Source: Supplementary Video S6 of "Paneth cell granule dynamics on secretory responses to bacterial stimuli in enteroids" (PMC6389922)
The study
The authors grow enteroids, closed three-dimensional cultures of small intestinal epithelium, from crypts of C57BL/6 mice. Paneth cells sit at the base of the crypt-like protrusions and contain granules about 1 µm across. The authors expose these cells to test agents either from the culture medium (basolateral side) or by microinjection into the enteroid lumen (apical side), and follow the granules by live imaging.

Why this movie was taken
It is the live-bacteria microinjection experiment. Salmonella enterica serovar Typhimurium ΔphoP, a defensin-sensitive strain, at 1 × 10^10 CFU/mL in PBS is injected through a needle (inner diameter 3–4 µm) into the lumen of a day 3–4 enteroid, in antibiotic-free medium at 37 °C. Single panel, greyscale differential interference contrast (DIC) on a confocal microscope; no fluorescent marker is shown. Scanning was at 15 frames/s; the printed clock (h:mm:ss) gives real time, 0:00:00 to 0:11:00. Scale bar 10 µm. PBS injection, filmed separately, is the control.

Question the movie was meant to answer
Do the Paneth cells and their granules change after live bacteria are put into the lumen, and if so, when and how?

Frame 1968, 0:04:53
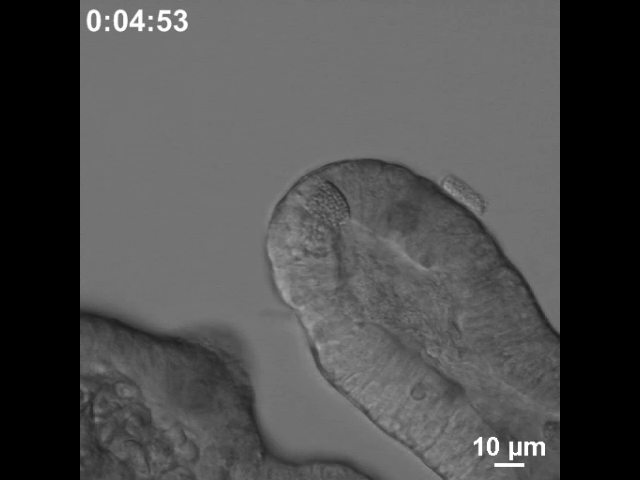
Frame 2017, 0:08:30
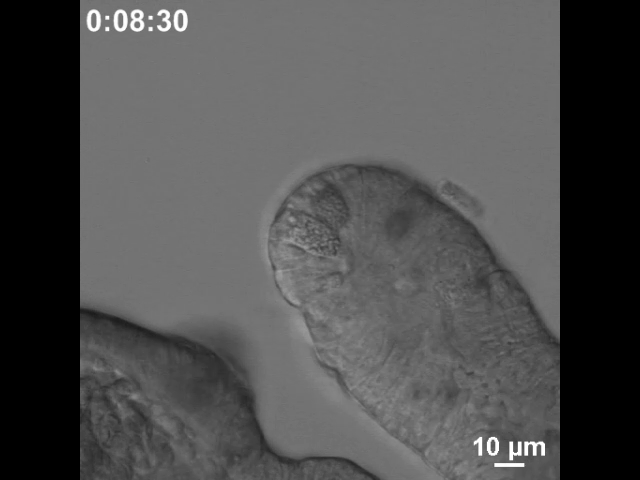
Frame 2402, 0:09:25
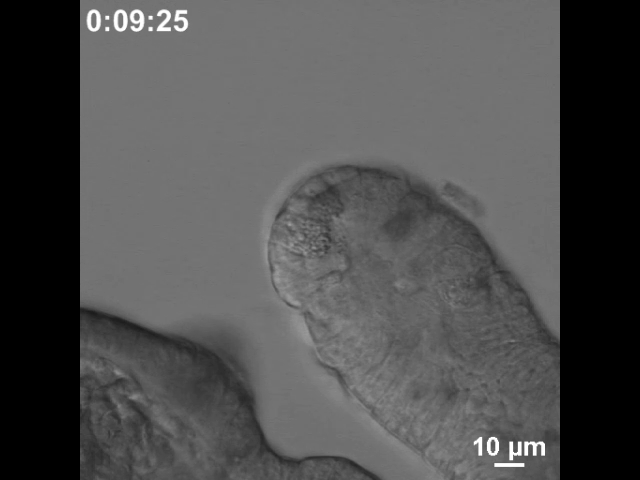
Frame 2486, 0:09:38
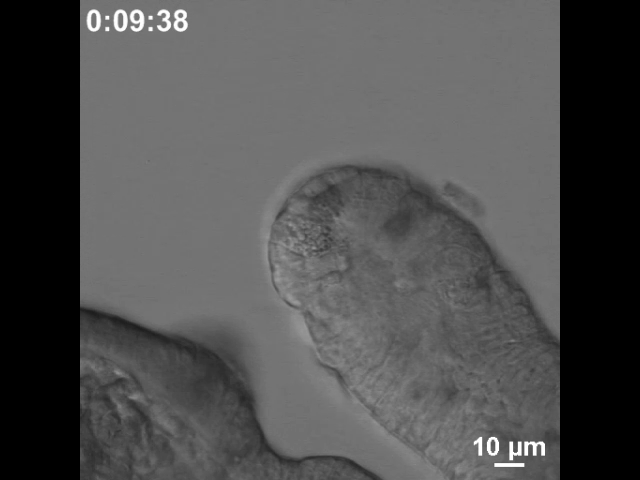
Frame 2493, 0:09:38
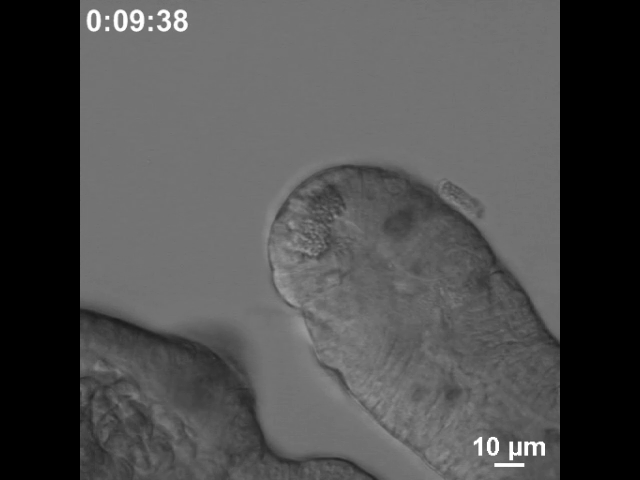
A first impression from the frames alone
Both Paneth granule fields draw back from the lumen together, about 7.5 minutes after the dense Salmonella dose. The frames show both granule fields holding a wedge until about 8:53. The lower field then becomes blunter and both withdraw by a few micrometres, leaving a pale space between the apices, while the neighbouring bud and opposite flank look unchanged. Loss of the most apical granules first is what apical exocytosis predicts. The near-simultaneous start in two adjacent cells could mean a shared luminal stimulus, cell-to-cell signalling, or one contraction of the crypt base. Adjacent cell borders also move by about 2 µm, so mechanics explains part of it. It is the only local late change that could be the sought response, and it is slow and partial, not burst-like. Secretion is inference; no fusion event was seen.

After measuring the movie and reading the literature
Paneth granule packs retreat minutes after Salmonella injection
About seven and a half minutes after live Salmonella were put inside one mini-gut, two neighbouring defence cells drew their granules back from the inner cavity some ten seconds apart, which fits the delayed granule release that the authors report from this same movie but is partly a movement of the tissue itself.

The retreat is real; that it is secretion cannot be shown from this film. There is no 3D granule count, no resolved fusion event, and the PBS film stops at 3:00, before a 7.5-minute response could appear.

Paneth cells should answer luminal bacteria by emptying granules into the crypt lumen. In 2 of 2 visible cells of one enteroid, the granule field drew back from the lumen during one uncut segment, while remote tissue stayed within 0.2 µm. The upper cell's edge was steady at 8.9 µm (SD 0.13) and then withdrew by a median 2.5 µm; the lower cell withdrew by about 2 µm, and 2.3-4.0 µm on three of six rays. The lower cell leads by about 11 s at half-change, with a noisy tracker; by eye the onsets are 5-10 s apart. They are close in time, not simultaneous.

Two processes may be mixed. Surviving granules near the apex move basalward by 1.3-2.5 µm and nearby tissue by 0.6-1.2 µm, against 0.3 µm or less in the quiet period before. The edge goes further than the granules of its own cell on only 5 of 11 rays: 3 of 6 in the lower cell, 2 of 5 in the upper. So movement explains most of the upper cell's shift, and the case for lost granules rests mainly on the lower cell. That cell also turns blunt and leaves fine speckle in the vacated space, as carbachol-treated cells do more strongly. Against this, its traced area falls only 9%, then 5%, and the speckle could be bacteria. I put partial release with contraction at about 60%, mechanics or tilt alone at about 30%.

The core is already in the source paper. It states that cells begin releasing granules 4-19 min after this injection, citing this video, with 15.67% loss against 0.76% for PBS. Dense bacteria are visible by 1:31 and the retreat starts near 8:53-8:56, about 7.4 min later, inside that range. The Fig. 4c stills seem to show another enteroid in differing planes. The paper does not mention the close timing of two neighbours or the tissue movement, which could add to an area change measured in two images. Searches found no report of such timing, but one pair cannot tell a shared stimulus, signalling and a common squeeze apart. The skipped interval, 4:58 to 8:30, leaves earlier release open. This is largely a rediscovery of the authors' own result, so interest is low.

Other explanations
1. Contraction, shape change or local tilt only, with granules moving partly out of plane: about 30%. For: granules and tissue move in the same seconds, 6 of 11 rays need nothing more, the basal outline moves 0.6-0.7 µm, and a round body comes into view basal to the upper cell. Against: blunting, speckle, excess retreat on 5 of 11 rays. One DIC plane cannot separate this from release.
2. Focus or stage artefact: about 5%. For: the upper cell is off its best plane until 9:38. Against: bud and flank stay sharp and still; onset is local and gradual.
3. Late response to injection, needle wound, light or lumen closure rather than to bacteria: about 5%. For: the lumen had closed by 8:30 and PBS is filmed for only 3 min. Against: 20 s of stability before onset; high-dose light suppressed CCh-induced release in a later study of enteroids; the paper's 20 min PBS value is 0.76%.
Cell-to-cell signalling as the reason for the close timing: untested; one pair of cells, and a shared stimulus or squeeze is enough.

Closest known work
PMC6389922 (opened): the source and nearest result. Same kind of event, same delay range, same video. Left over: close timing of one cell pair and the share of tissue movement.
PMC11567556 (opened, passages): CCh-induced granule-area loss in DIC, suppressed by high-dose light; other stimulus.
PMC6155010 (opened, passages): Paneth degranulation by two-photon imaging in live mice; passages returned gave no timing between neighbours.
PMC7844539 (opened, passages): Salmonella microinjected into enteroids; cites the source paper for Paneth secretion.
PMC6893607 (abstract only): butyrate and leucine induce secretion in isolated crypts.
No hit in six searches described near-synchronous release by adjacent Paneth cells; abstracts only, so weak evidence of absence.

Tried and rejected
Half-pixel frame-to-frame tracking rounded slow drift to zero; replaced by longer steps with 0.1 px search. The texture edge tracker failed on PBS, so PBS absence rests on viewing. PBS patch tracking gave 0.2-1.7 µm over about 100 s, mixed with whole-crypt drift and correlations down to 0.49; not used, but it shows granule fields also shift by about a micrometre under PBS. Plane-matching across the 4:58-8:30 gap failed: flank correlation 0.67-0.77 with 6-7 px shifts, or no match. LPS shrinkage was not measured because of refocus. My first draft said that retreat exceeds granule motion on most rays; the count is 5 of 11, so that was withdrawn.

